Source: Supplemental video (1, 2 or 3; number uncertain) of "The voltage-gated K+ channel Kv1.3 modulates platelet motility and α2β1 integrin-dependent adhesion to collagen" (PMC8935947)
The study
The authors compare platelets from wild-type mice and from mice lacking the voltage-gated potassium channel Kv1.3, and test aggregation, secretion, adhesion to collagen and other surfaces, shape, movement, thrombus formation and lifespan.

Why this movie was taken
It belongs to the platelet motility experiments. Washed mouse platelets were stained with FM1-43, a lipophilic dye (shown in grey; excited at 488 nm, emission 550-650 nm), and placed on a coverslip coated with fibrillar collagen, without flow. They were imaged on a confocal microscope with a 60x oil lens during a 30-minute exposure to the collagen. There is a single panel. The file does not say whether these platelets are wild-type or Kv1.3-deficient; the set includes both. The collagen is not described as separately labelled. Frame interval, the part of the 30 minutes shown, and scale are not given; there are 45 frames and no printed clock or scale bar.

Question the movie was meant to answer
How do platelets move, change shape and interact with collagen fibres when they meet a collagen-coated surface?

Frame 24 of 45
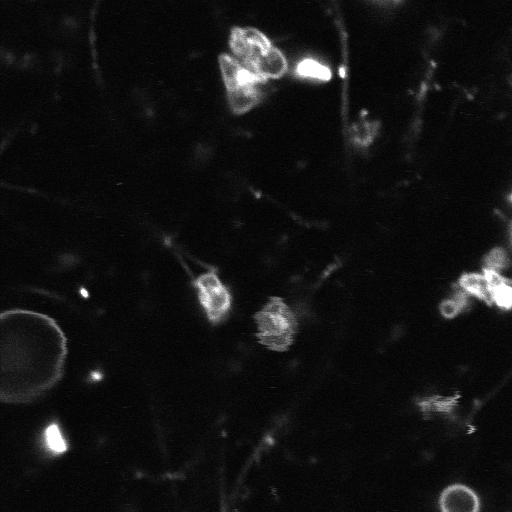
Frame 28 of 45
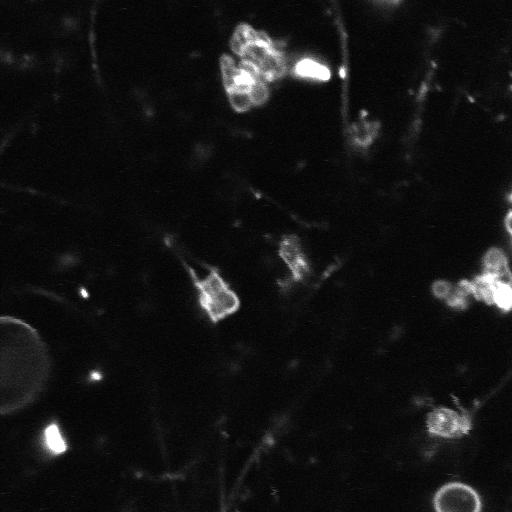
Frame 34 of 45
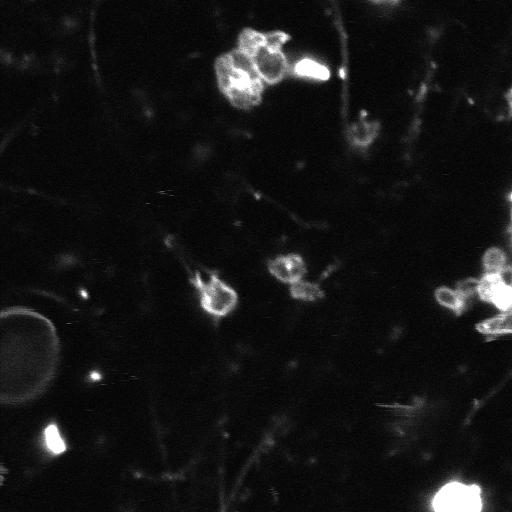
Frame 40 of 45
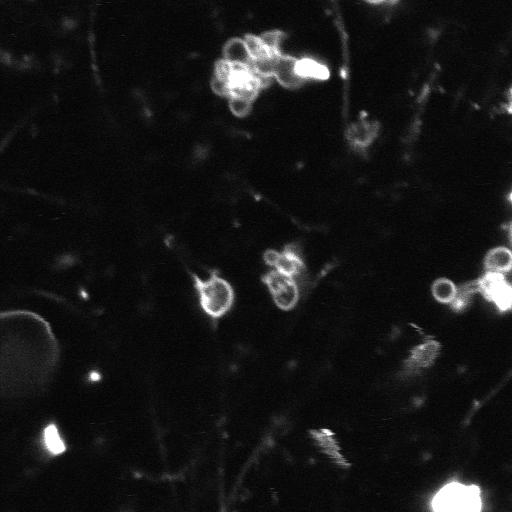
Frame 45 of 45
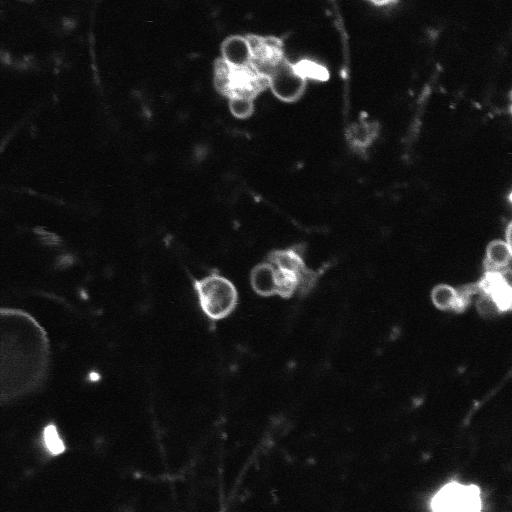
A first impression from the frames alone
Separate platelet groups turn into smooth, dark-centred rings within one late window. Seen: the edge group's stalked member becomes a clean ring around frames 37-38. Its upper member goes from a hazy disc to a dark-centred ring by about 43. A cluster lobe opens by 40, the lobe on the intensely stained body by 41-42, and a ring appears in the short-fibre group at 43. The fibre-pulling platelet also rounds up. These cells do not touch and seem to have attached at very different frames. Known: collagen-stimulated platelets can balloon after sustained calcium entry, and aggregate neighbours can do so together. Inference: clustering across separate groups suggests a shared trigger (soluble ADP or thromboxane, total collagen exposure, or light and dye stress) rather than each cell's own contact time. A slow focus change could produce part of the same pattern.

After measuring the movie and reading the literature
Platelets on collagen swell into balloons; shared timing unproven
Mouse platelets stuck to collagen swell into smooth hollow balloons, several of them late in the movie, but at least one swelled much earlier, and this one short movie is too small to show whether separate groups respond to a common signal.

Platelets that meet collagen can swell into thin-walled hollow balloons. The first reader saw several become smooth rings in frames 36-45 and proposed a shared trigger. Calcium, annexin V, depth and an unexposed field were not imaged, and this is one movie, so cause cannot be tested.

The rings are real, but the window is not exclusive. Of nine rings or rounding cells followed, four begin or bulge inside frames 36-45: two cluster lobes (36-38 and 38), the lobe on the bright body (40-41, from a compartment already dark by about 30), and the short-fibre ring (43). Five do not: the edge upper member opens at 35, the stalked edge member has a dark centre from 22 and enlarges at 38, the fibre-pulling platelet rounds gradually, a bottom-right cell is a ring from 13-14, and a right-edge ring is seen at 28-31, with unknown onset. Sharpness is flat over 34-45 and no frames repeat.

Is the late clustering more than chance? Evidence for it: the reader's four groups give p=0.03, little changed by attachment errors of four frames, and onsets are far less spread than attachments. Evidence against: p is 0.13 without the gradual puller, 0.10 with the bottom-right ring, and 0.28-0.68 if earlier dark centres count as onset. The test has power of only 0.60 and was chosen after seeing the data. So a shared influence is neither shown nor excluded. Delays of 11-34 frames do speak against a fixed contact clock, as the reader suggested.

One unlisted event is clear, in 1 of 9 rings. The bottom-right balloon, after growing from 7 to 21 pixels radius, saturates between frames 29 and 30 in almost the same outline and stays so. I infer loss of the membrane barrier; scrambling-linked dye binding, reported for a related dye in T cells, or an object landing are alternatives. The older bright bodies are saturated from frame 1, so their origin is unknown.

The other two movies are transmitted-light and cannot test the rings.

The source paper uses these videos for filopodia, fibre pulling and tracks; I found no mention of ballooning in text or Figures 2-5. Ballooning on collagen is known, including in mouse platelets. In human aggregates it was synchronised within but not between aggregates, thrombin-dependent and insensitive to apyrase and aspirin, which weighs against ADP or thromboxane, though those were plasma preparations.

I conclude: known ballooning with variable delay is most likely, and the shared trigger is undecided. Annexin V, calcium dye, unexposed fields and longer movies would settle it.

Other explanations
1. Shared diffusible trigger (ADP, thromboxane, trace thrombin). For: p=0.03 for four groups. Against: bottom-right ring at 13; p 0.10-0.68 with other defensible choices. PMC5459805 reports synchrony within but not between aggregates, unaffected by apyrase or aspirin, but in human plasma. About 15%.
2. Cumulative light or dye exposure. For: same field scanned throughout; background rises 8 to 12; the bottom-left bright body's saturated area rises 165 to 312 px; an ageing hazard fits. Against: one balloon starts at 13; the large ring read as a red cell shows no late step in interior signal, though this measure is noisy (16-42). No unexposed field. About 20%, and it could act together with ballooning.
3. Focus drift revealing older rings. For: slow position and sharpness trends; the edge upper member was a hazy disc first. Against: sharpness flat in 34-45; radii grow; the short-fibre ring fills space empty at 42. About 5% for the whole pattern, perhaps 20% for the edge upper member.
4. Flat spreading. Against: thin bright rim, dark interior, free bulging. Under 5%.
5. Fixed contact clock. Delays 11-34 frames speak against it.

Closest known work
Nearest: PMC5459805 (opened; passages). Human platelets on collagen balloon; washed platelets show primary contact-driven ballooning; aggregates in plasma balloon synchronously, calcium- and thrombin-dependent, within but not between aggregates, insensitive to apyrase and aspirin. Same: balloons on collagen, several per aggregate. Differs: human, mainly plasma, calcium dye; here mouse, washed, FM1-43. Left as new: only the unproven possibility of synchrony between groups, and one dye flood.
PMC6012506 (opened; passages): mouse platelets on fibrillar collagen balloon; aquaporin-1 loss does not reduce this. Same species, surface and structure; no between-cell timing in the passages read.
PMC7472438 (opened; passages): human balloons on collagen, end-point annexin V.
PMC6345885 (opened; passages): FM4-64 binding rises dramatically and reversibly in ionomycin-treated Jurkat cells; a lead for the flood, different cell.
PMC8371123 (opened): TMEM16F membrane expansion; no platelet balloons in passages read.
PMC6717295 (not opened; abstract): histone H4 ballooning.

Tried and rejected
Focus change as sole cause and spliced or repeated frames. Synchrony as a firm statistical result: it depends on which onset is used, and the test is underpowered. A dark-blob count in the transmitted-light movies: rises gradually but objects are not identifiable as balloons. A late red-cell diameter measurement failed, so no absolute scale is claimed. My first boxes on the old bright bodies were misplaced; re-measured in a check, both were saturated from frame 1 and show no flood step, so the idea that they are earlier flooded balloons is untested. Cluster and edge-core saturation rises gradually, not as a flood. Searches for FM1-43 balloon rupture and single-cell delays gave no direct match.

